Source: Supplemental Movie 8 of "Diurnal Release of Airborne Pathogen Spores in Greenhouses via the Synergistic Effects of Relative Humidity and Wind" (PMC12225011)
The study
The authors examine how relative humidity (RH) and wind affect the spores of Corynespora cassiicola, the fungus that causes cucumber target leaf spot, using greenhouse counts, microscopy, force measurements and wind tunnel tests.

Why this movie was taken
It accompanies the observations of spores in changing humidity. The fungus is grown on a block of agar medium in a small sealed acrylic box under a microscope, and calcium chloride desiccant is added to lower the RH; this is the paper's general method, and the exact setup for this movie is not stated. The stated RH range is 100% to 57.5%. No fluorescent marker is described. The inset at top left is a data logger showing temperature (°C), RH (%) and a clock; it reads 92.5% in the first usable frame and 57.4% in the last. The clock readings (16:33 and 08:25) do not give a clear elapsed time. Some spores are in the field before the RH is changed. Spores average about 122 by 7 µm; no scale bar or frame interval is given. The red circle is an added overlay whose meaning is not stated.

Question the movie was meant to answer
What, if anything, happens to the spores in the field of view as RH changes?

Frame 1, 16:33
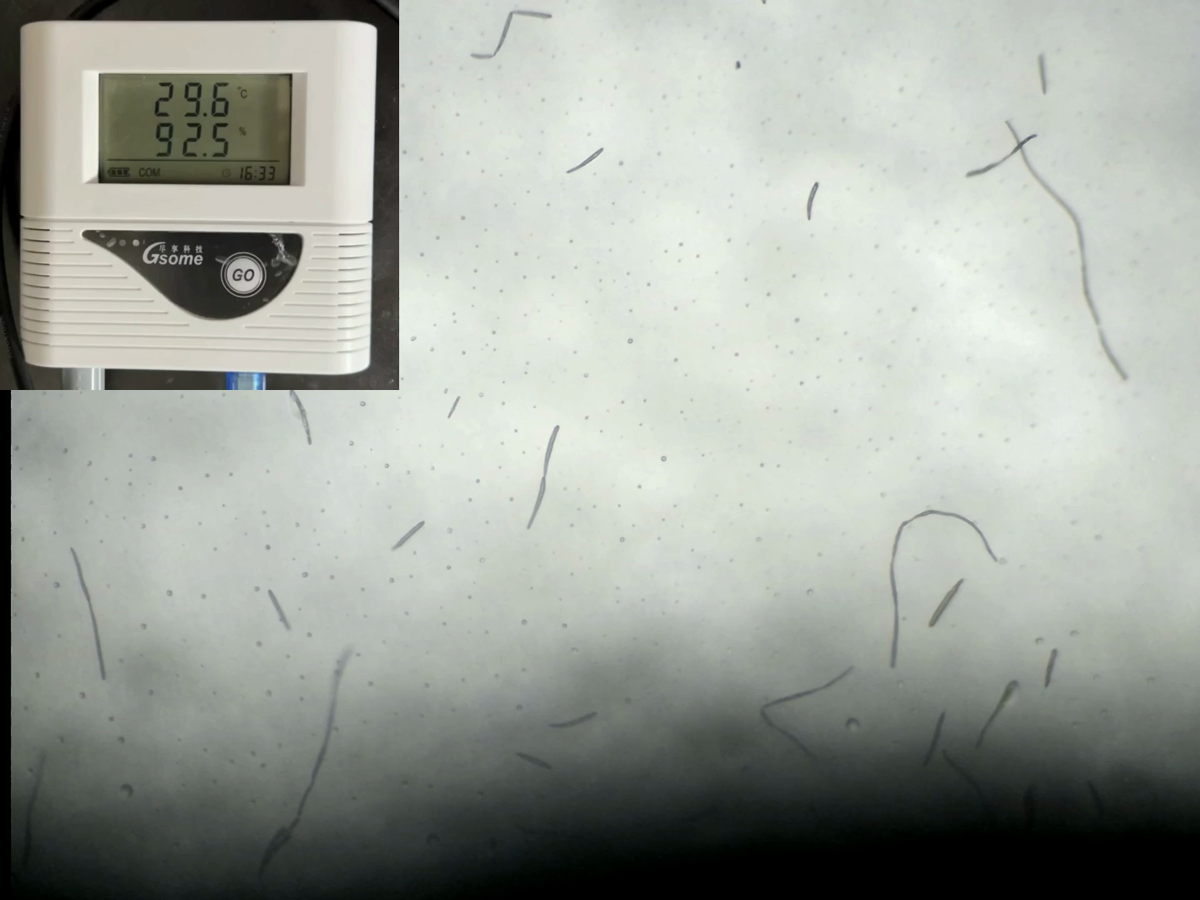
Corynespora cassiicola spreads between cucumber leaves by airborne conidia, long multicellular spores that form at the tips of upright stalks called conidiophores, singly or in short chains. Each conidium stays attached at a narrow basal scar until that junction fails. In other dry-dispersed fungi, falling humidity can help: walls lose water and shrink or twist, straining the junction, and drier surfaces hold spores less tightly by capillary forces and can retain charge. Wind may then carry the spores off. Here the desiccant will dry the air around the culture, testing whether humidity change alone releases, moves or deforms spores.

At 92.5% RH and 29.6 °C, the air is still moist and the walls are probably well hydrated. Some two dozen slender bodies already lie apart from one another, so part of the crop had probably been shed or transferred before drying. Most are short, straight rods consistent with single conidia; the much longer, bent or hooked ones could be long conidia, unbroken chains, germinated spores or hyphal fragments. Natural wall pigment and refraction make them visible. The dark band along one edge is probably the agar block with its colony, too opaque to show conidiophores. The tiny dots may be condensed droplets. One frame cannot show whether any spore is moving.

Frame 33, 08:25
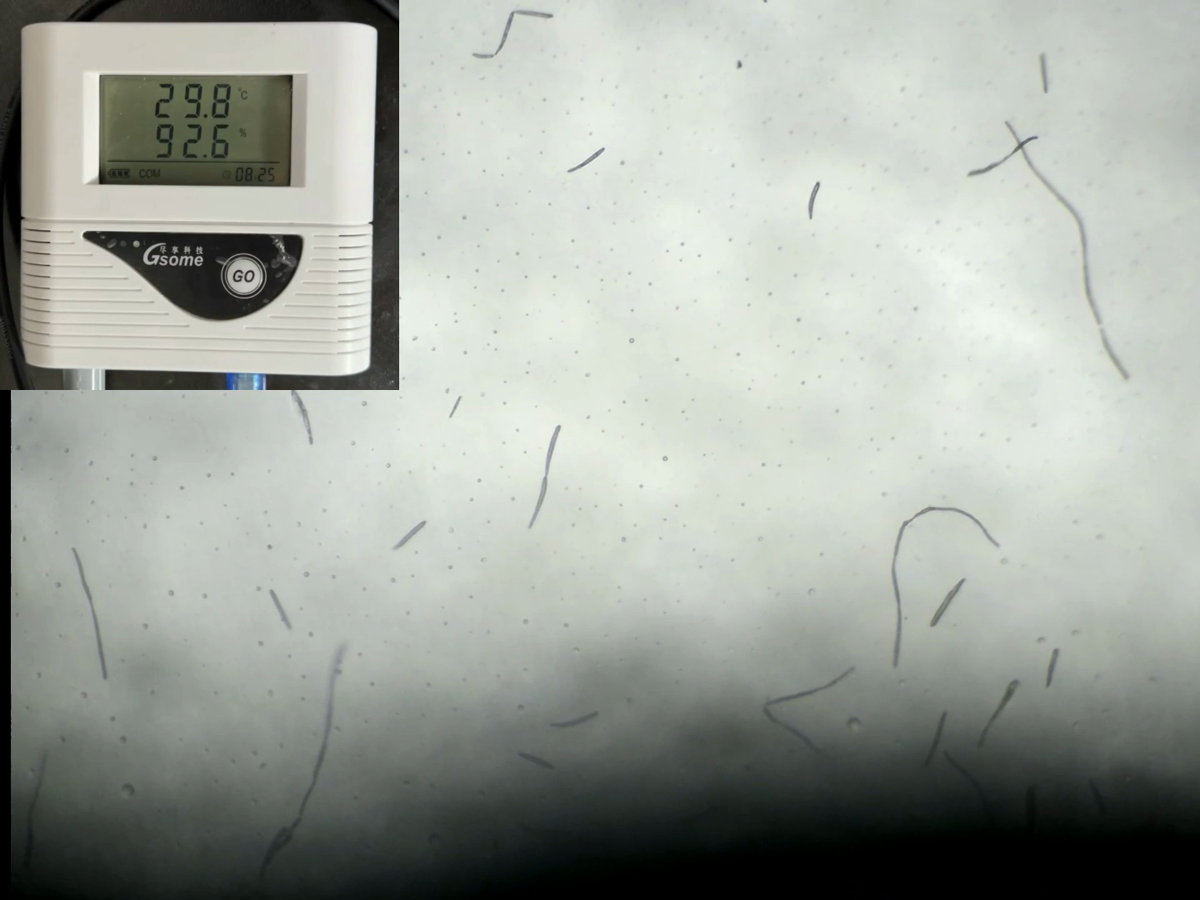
The detached conidia stay put because the air around them has not yet dried: RH reads 92.6% and temperature has risen only 0.2 °C. The short rods keep their places, lengths and orientations, and none is seen to arrive or leave. At this humidity their walls are probably still close to hydrated, and thin water films may help hold them to the surface.

The clearest exceptions are two long bodies: the hooked one opens slightly as its free arm swings away from the rod beside it, and the blurred tip of the long filament near the colony edge shifts a little. Their free ends are probably less firmly held, so slight changes in wall water, charge or an air current could move them; these frames cannot separate those causes.

No rod sprouts a germ tube, so the bending is unlikely to reflect growth. The clock jump to 08:25, with nearly steady readings, looks more like a reset than a night passing.

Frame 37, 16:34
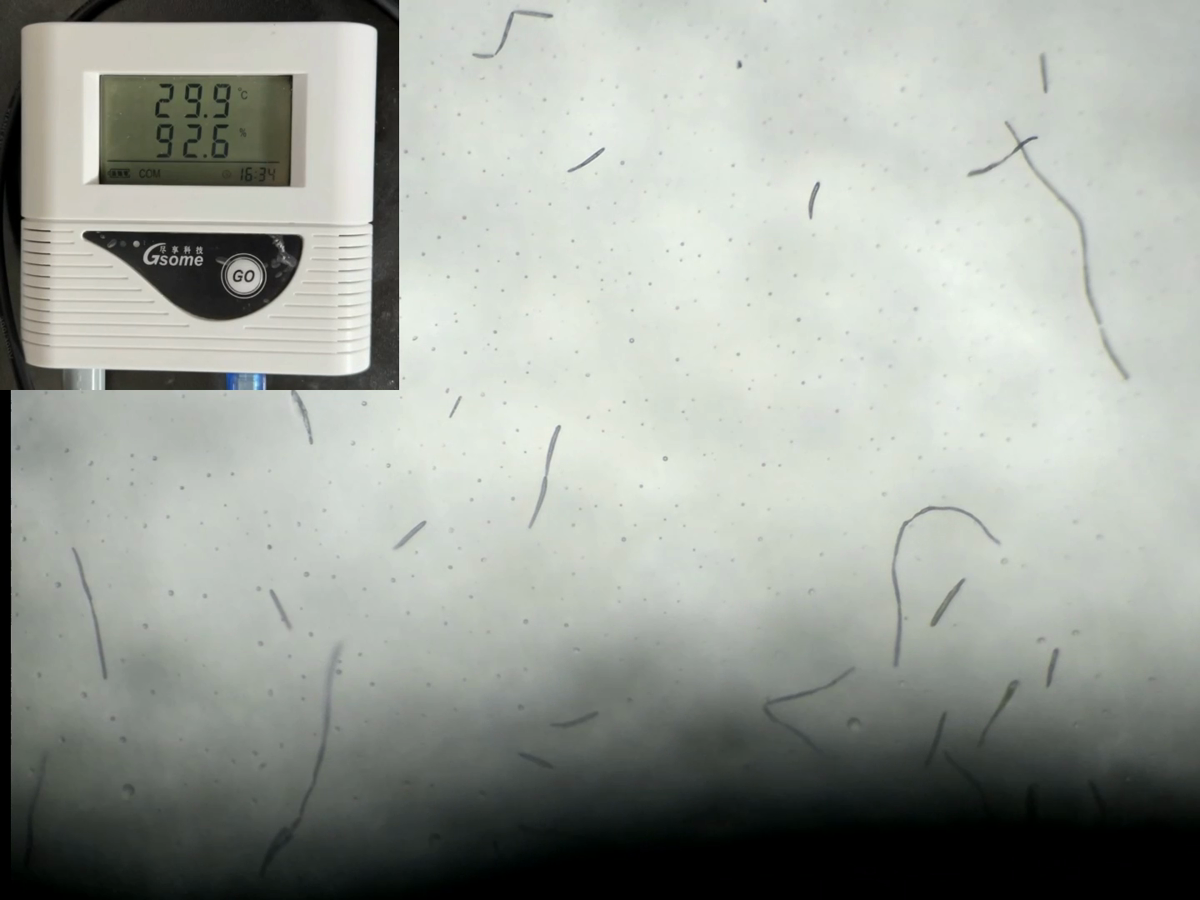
The detached conidia remain at rest because they have still met no drier air: RH holds at 92.6%, with temperature up only 0.1 °C. The rods neither leave, turn nor visibly shrink, and no new conidium lands. The tiny dots between them also persist, as expected if they are droplets in near-saturated air, though that doesn't prove they are water.

The long filament's free tip near the colony moves slightly again, while the hooked body barely changes. A loosely held end swaying in weak air currents would explain this without invoking drying. The colony's dark edge covers slightly more of the nearby rods, probably through a small shift of the block or a lighting change rather than growth.

Correction: the logger now reads 16:34, so 08:25 was probably its alternating date display (25 August), not a reset; only about a minute has passed. This makes a useful baseline, with no release over that minute of steady high humidity.

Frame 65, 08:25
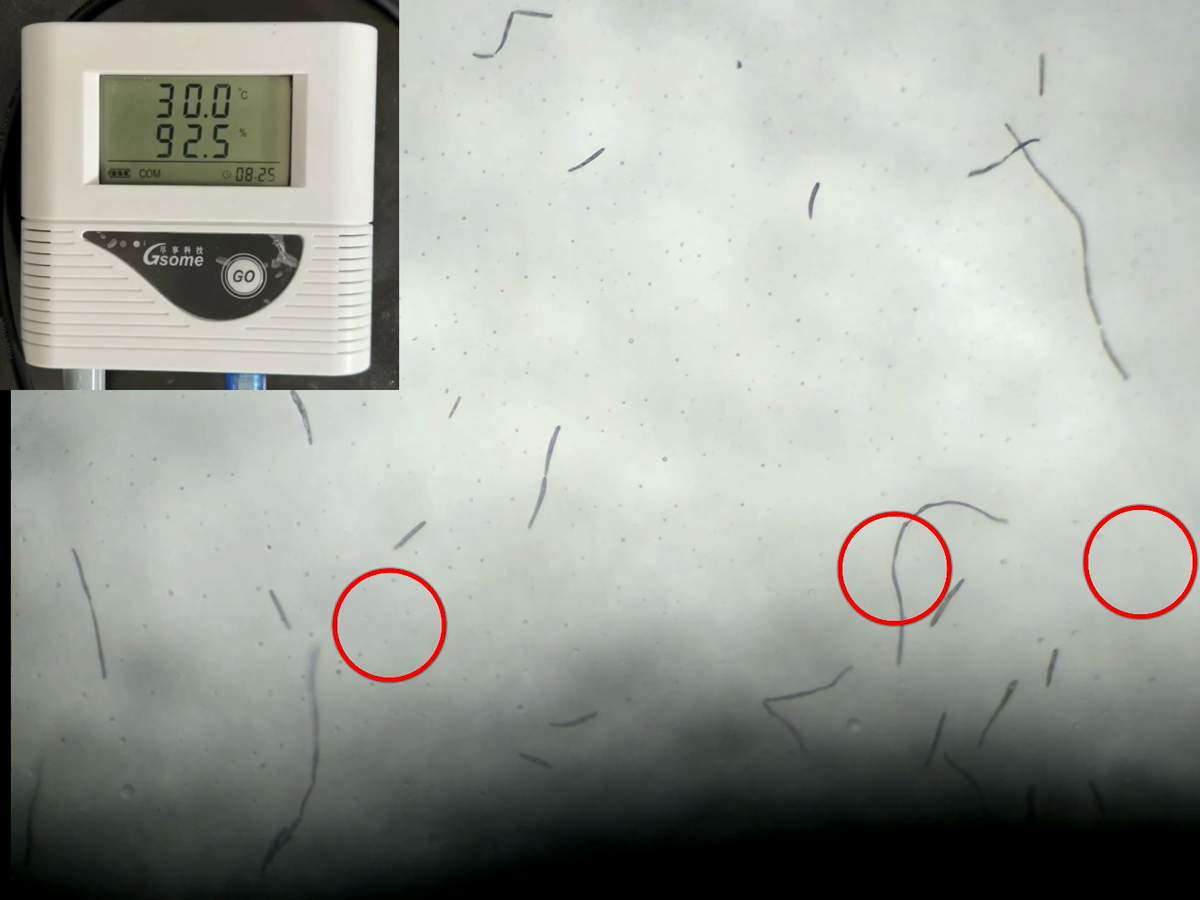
The longer, loosely held bodies are deforming progressively, while the short conidia stay where they were. The hooked body's free arm opens steadily, and the long filament by the colony swings its tip the same way throughout, mostly late in the interval; the V-shaped body's lower arm also shifts. Such one-way movement suits walls losing water unevenly, or water bridges letting go, better than the random swaying in air currents I suggested earlier, though a steady draught could still do it.

RH still flickers between 92.5 and 92.6% and temperature is 30.0 °C, so any drying is probably local, ahead of the logger. The tiny dots look fainter, as evaporating droplets would, but slight defocus could mimic that.

I see no conidium depart or land. Two of the three newly added circles enclose no obvious conidium and one crosses the hook's stem, so they may mark places to watch. The return to 08:25 supports an alternating date display.

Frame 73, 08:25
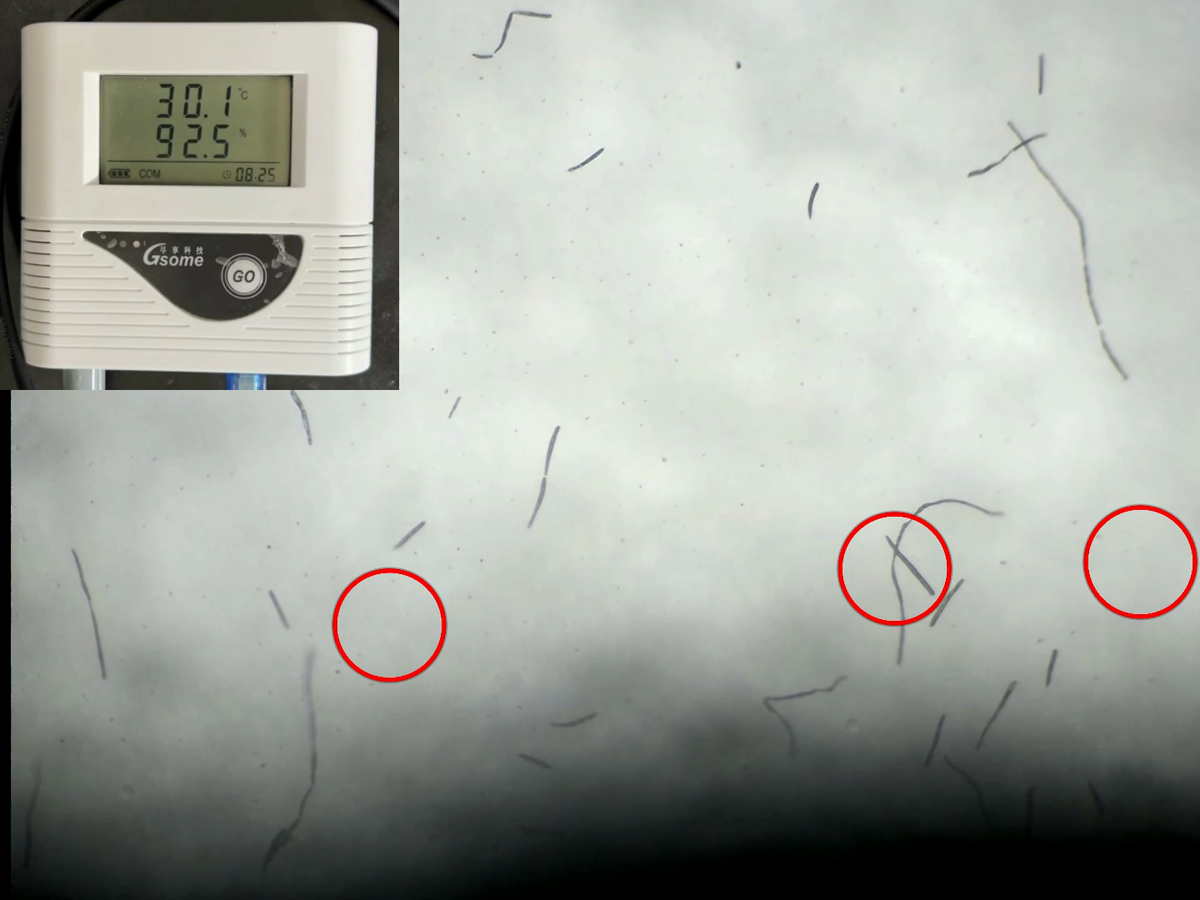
A single conidium has just come to rest across the stem of the hooked body, the first arrival in this movie. It is absent at the start, then appears whole and keeps its place and angle, so it landed rather than grew or slid there. Its flight is too quick to be caught. The colony is the likeliest source, but its launch is not seen. A conidiophore drying locally may have strained the basal scar until it failed; a weak air current could also have delivered it. Ripe conidia of this fungus can fall even in saturated air (PMC9687187), so one landing need not mean drying.

Several bodies nevertheless seem to lose water in these few seconds. The broad end of the two-part rod narrows to about three quarters of its first width, a pale gap sharpens between two segments of a chain-like body away from the colony, and the V-shaped body kinks one arm and draws in the other. About half the remaining tiny dots vanish, as droplets would. Evaporation of a water film around the rod could account for some of its narrowing. Bulk RH still reads 92.5%, at 30.1 °C, so this drying is probably local or ahead of the logger, and a drop in bulk humidity is not shown to be the trigger.

The circles now look like landing sites marked in advance, though the other two remain empty.

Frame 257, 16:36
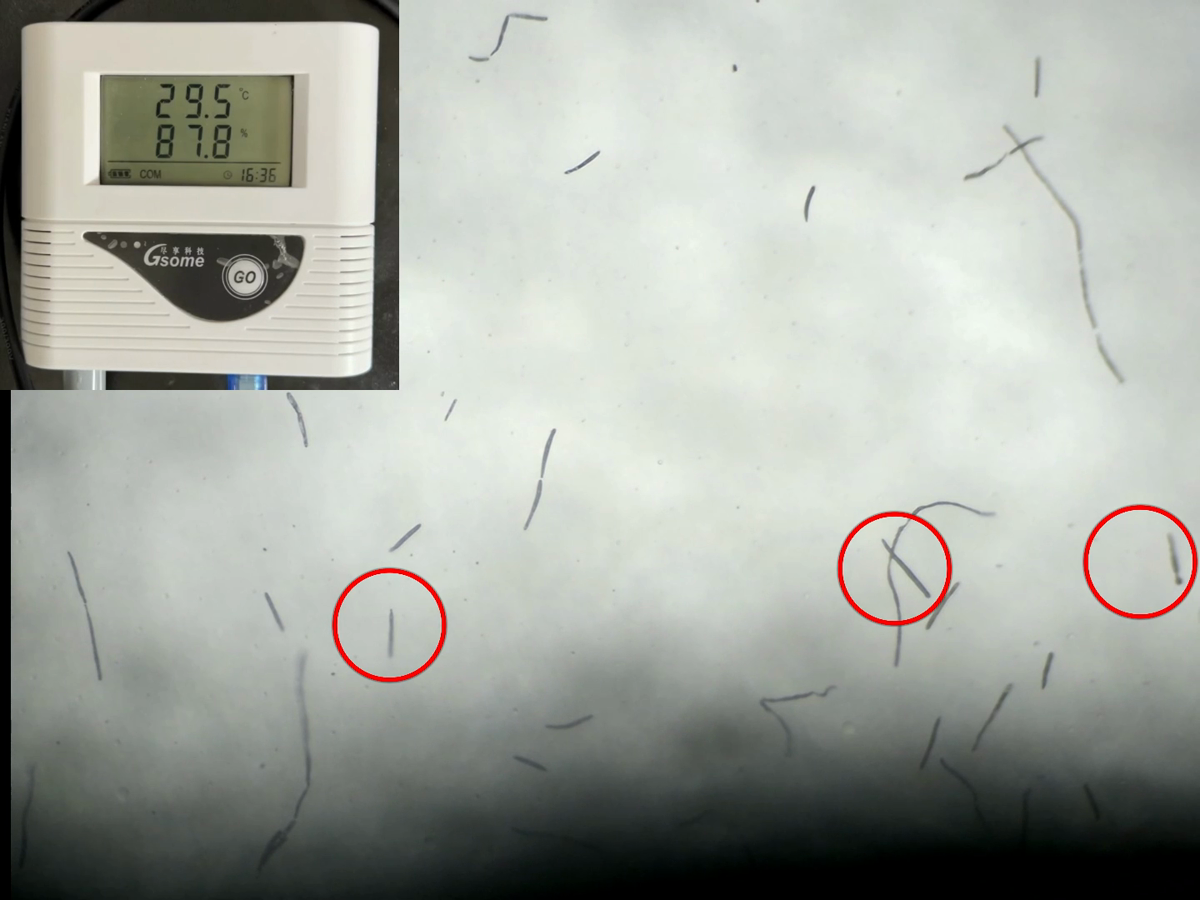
The colony is probably shedding conidia as its air begins to dry: two more land, the first at 92.3% RH and the second at 92.1%. Each appears whole and then keeps its place among the settled rods, so these are deposits rather than growth, and all three circles now mark landing sites. The right-hand arrival carries a dark knob at one end, perhaps its basal end or clinging debris.

RH then falls ever faster to 87.8% by 16:36, while temperature drops to 29.5 °C. Cooling alone would raise RH, so water vapour is truly leaving the air, yet no further conidium lands. A shadow crosses the logger just before this steep fall, so desiccant was probably being added then. Both landings came before that, so neither this handling nor the steep drying caused them. They may instead answer the first slight water loss, with the logger lagging behind the colony, or be ripe conidia falling anyway.

The settled conidia do not lift off, and their outlines change little more. Most remaining tiny dots fade, as evaporating droplets would.

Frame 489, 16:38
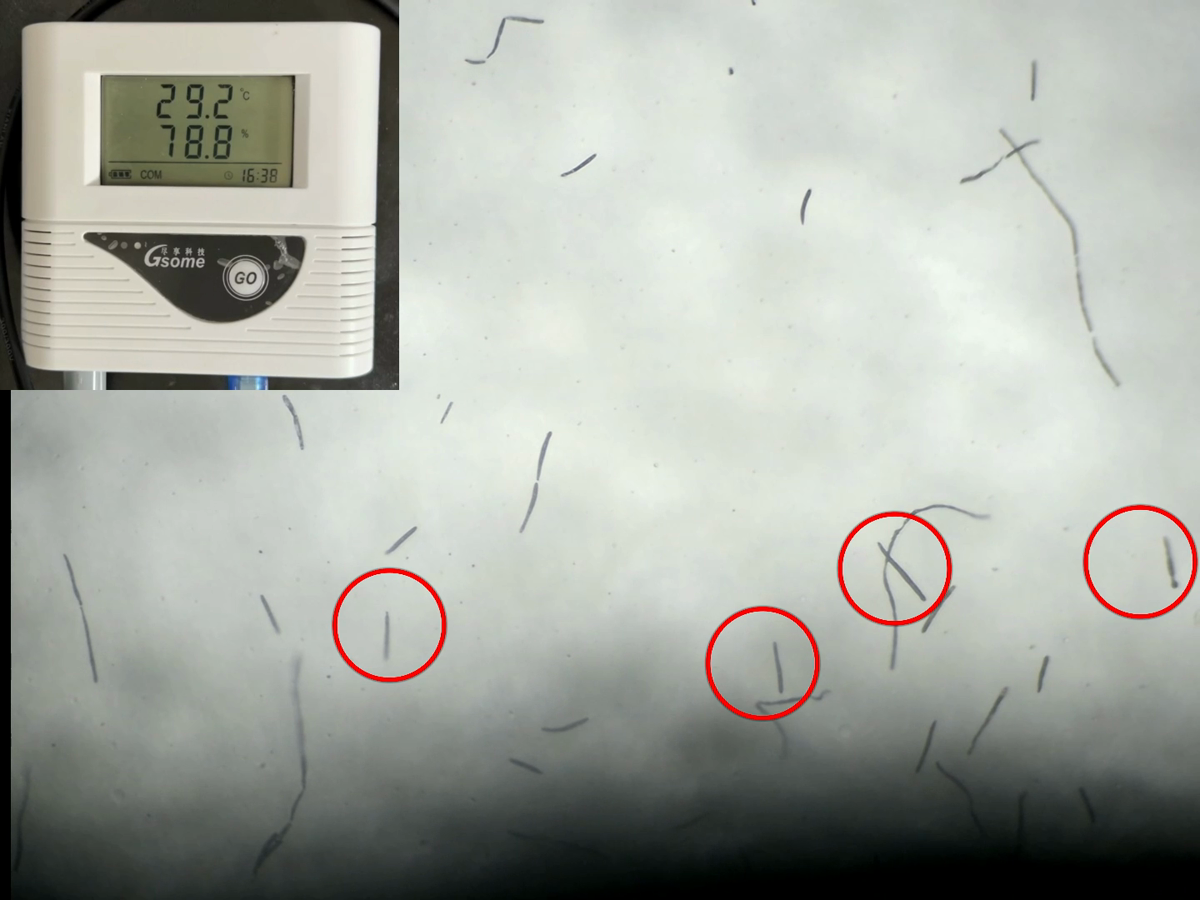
The colony is probably still shedding conidia as the air dries: a fourth lands beside the V-shaped body, between 87.8% and 85.3% RH. It appears whole, then keeps its place and angle, again a deposit rather than growth. Release therefore isn't confined to the first slight water loss, as I suggested, and a disturbance when the desiccant went in explains this late arrival less well.

RH then falls more slowly to 78.8%, at 29.2 °C, with no further landing. The most weakly held conidia may have gone first, leaving those with stronger scars, but four arrivals in one small field are too few to define a humidity threshold.

The hook and the long filament by the colony hold their shape through this nine-point fall, beyond a slight drift of the whole field. Their earlier bending thus doesn't track bulk RH; either local drying was already complete or something else moved them. Settled conidia neither lift off nor visibly shrivel, so drying alone isn't relaunching them here.

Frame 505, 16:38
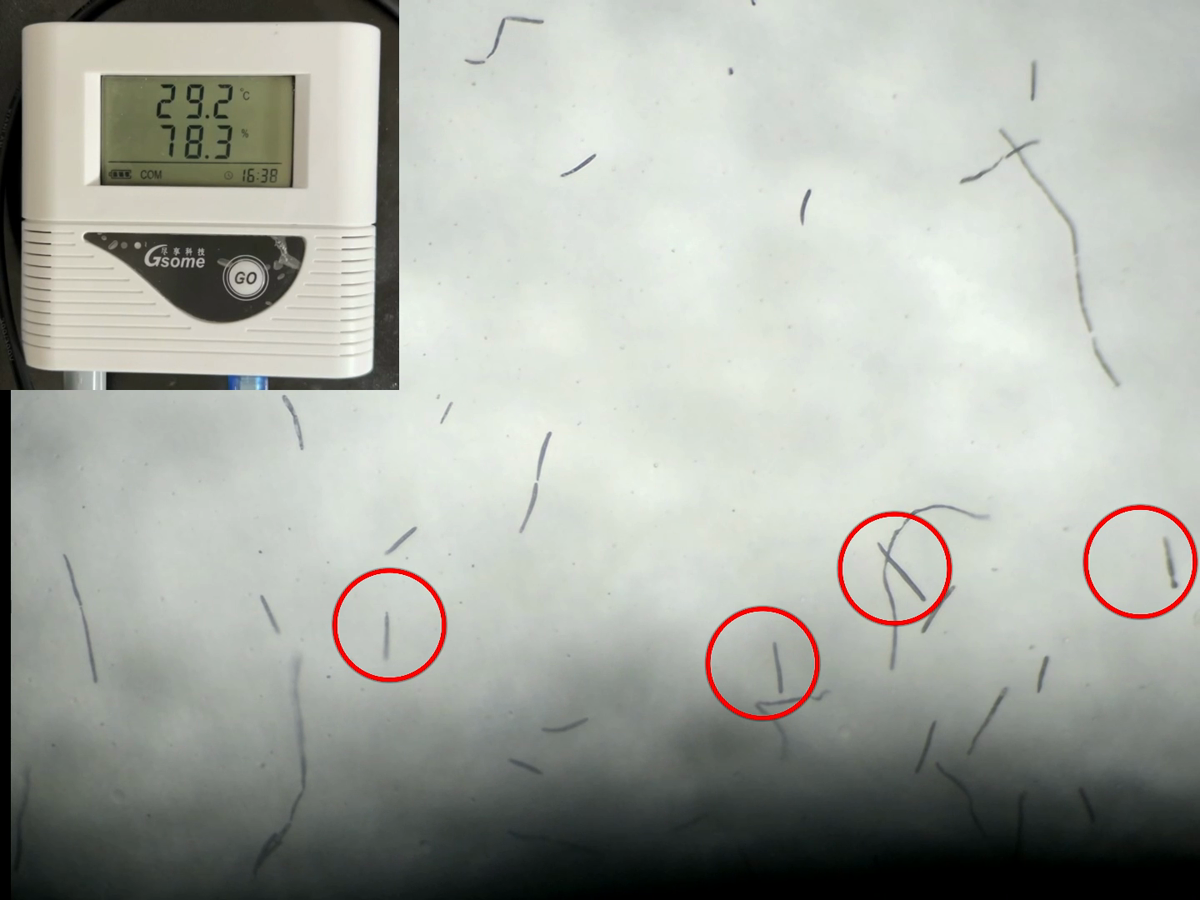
The colony sheds no further conidium into this field as RH slips only from 78.8% to 78.3%, near 29.2 °C and within the same clock minute. All four landed conidia keep their places and angles, and the settled rods, the hook and the long filament by the colony hold their shape. A pause this short, over half a humidity point, can't show that release has ended, because the earlier landings were also separated by long quiet stretches.

The conidia already down stay attached in air much drier than at the start, so losing capillary water has not been enough to free them. Dry contact forces probably still hold them, and lifting them again would likely need wind or another push. Their outlines have changed little since the early narrowing at about 92.5% RH, so whatever water they or their surface films lost quickly seems to have gone then; the walls have not collapsed further on a scale visible here, though a small loss from a width of roughly 7 µm would be missed.

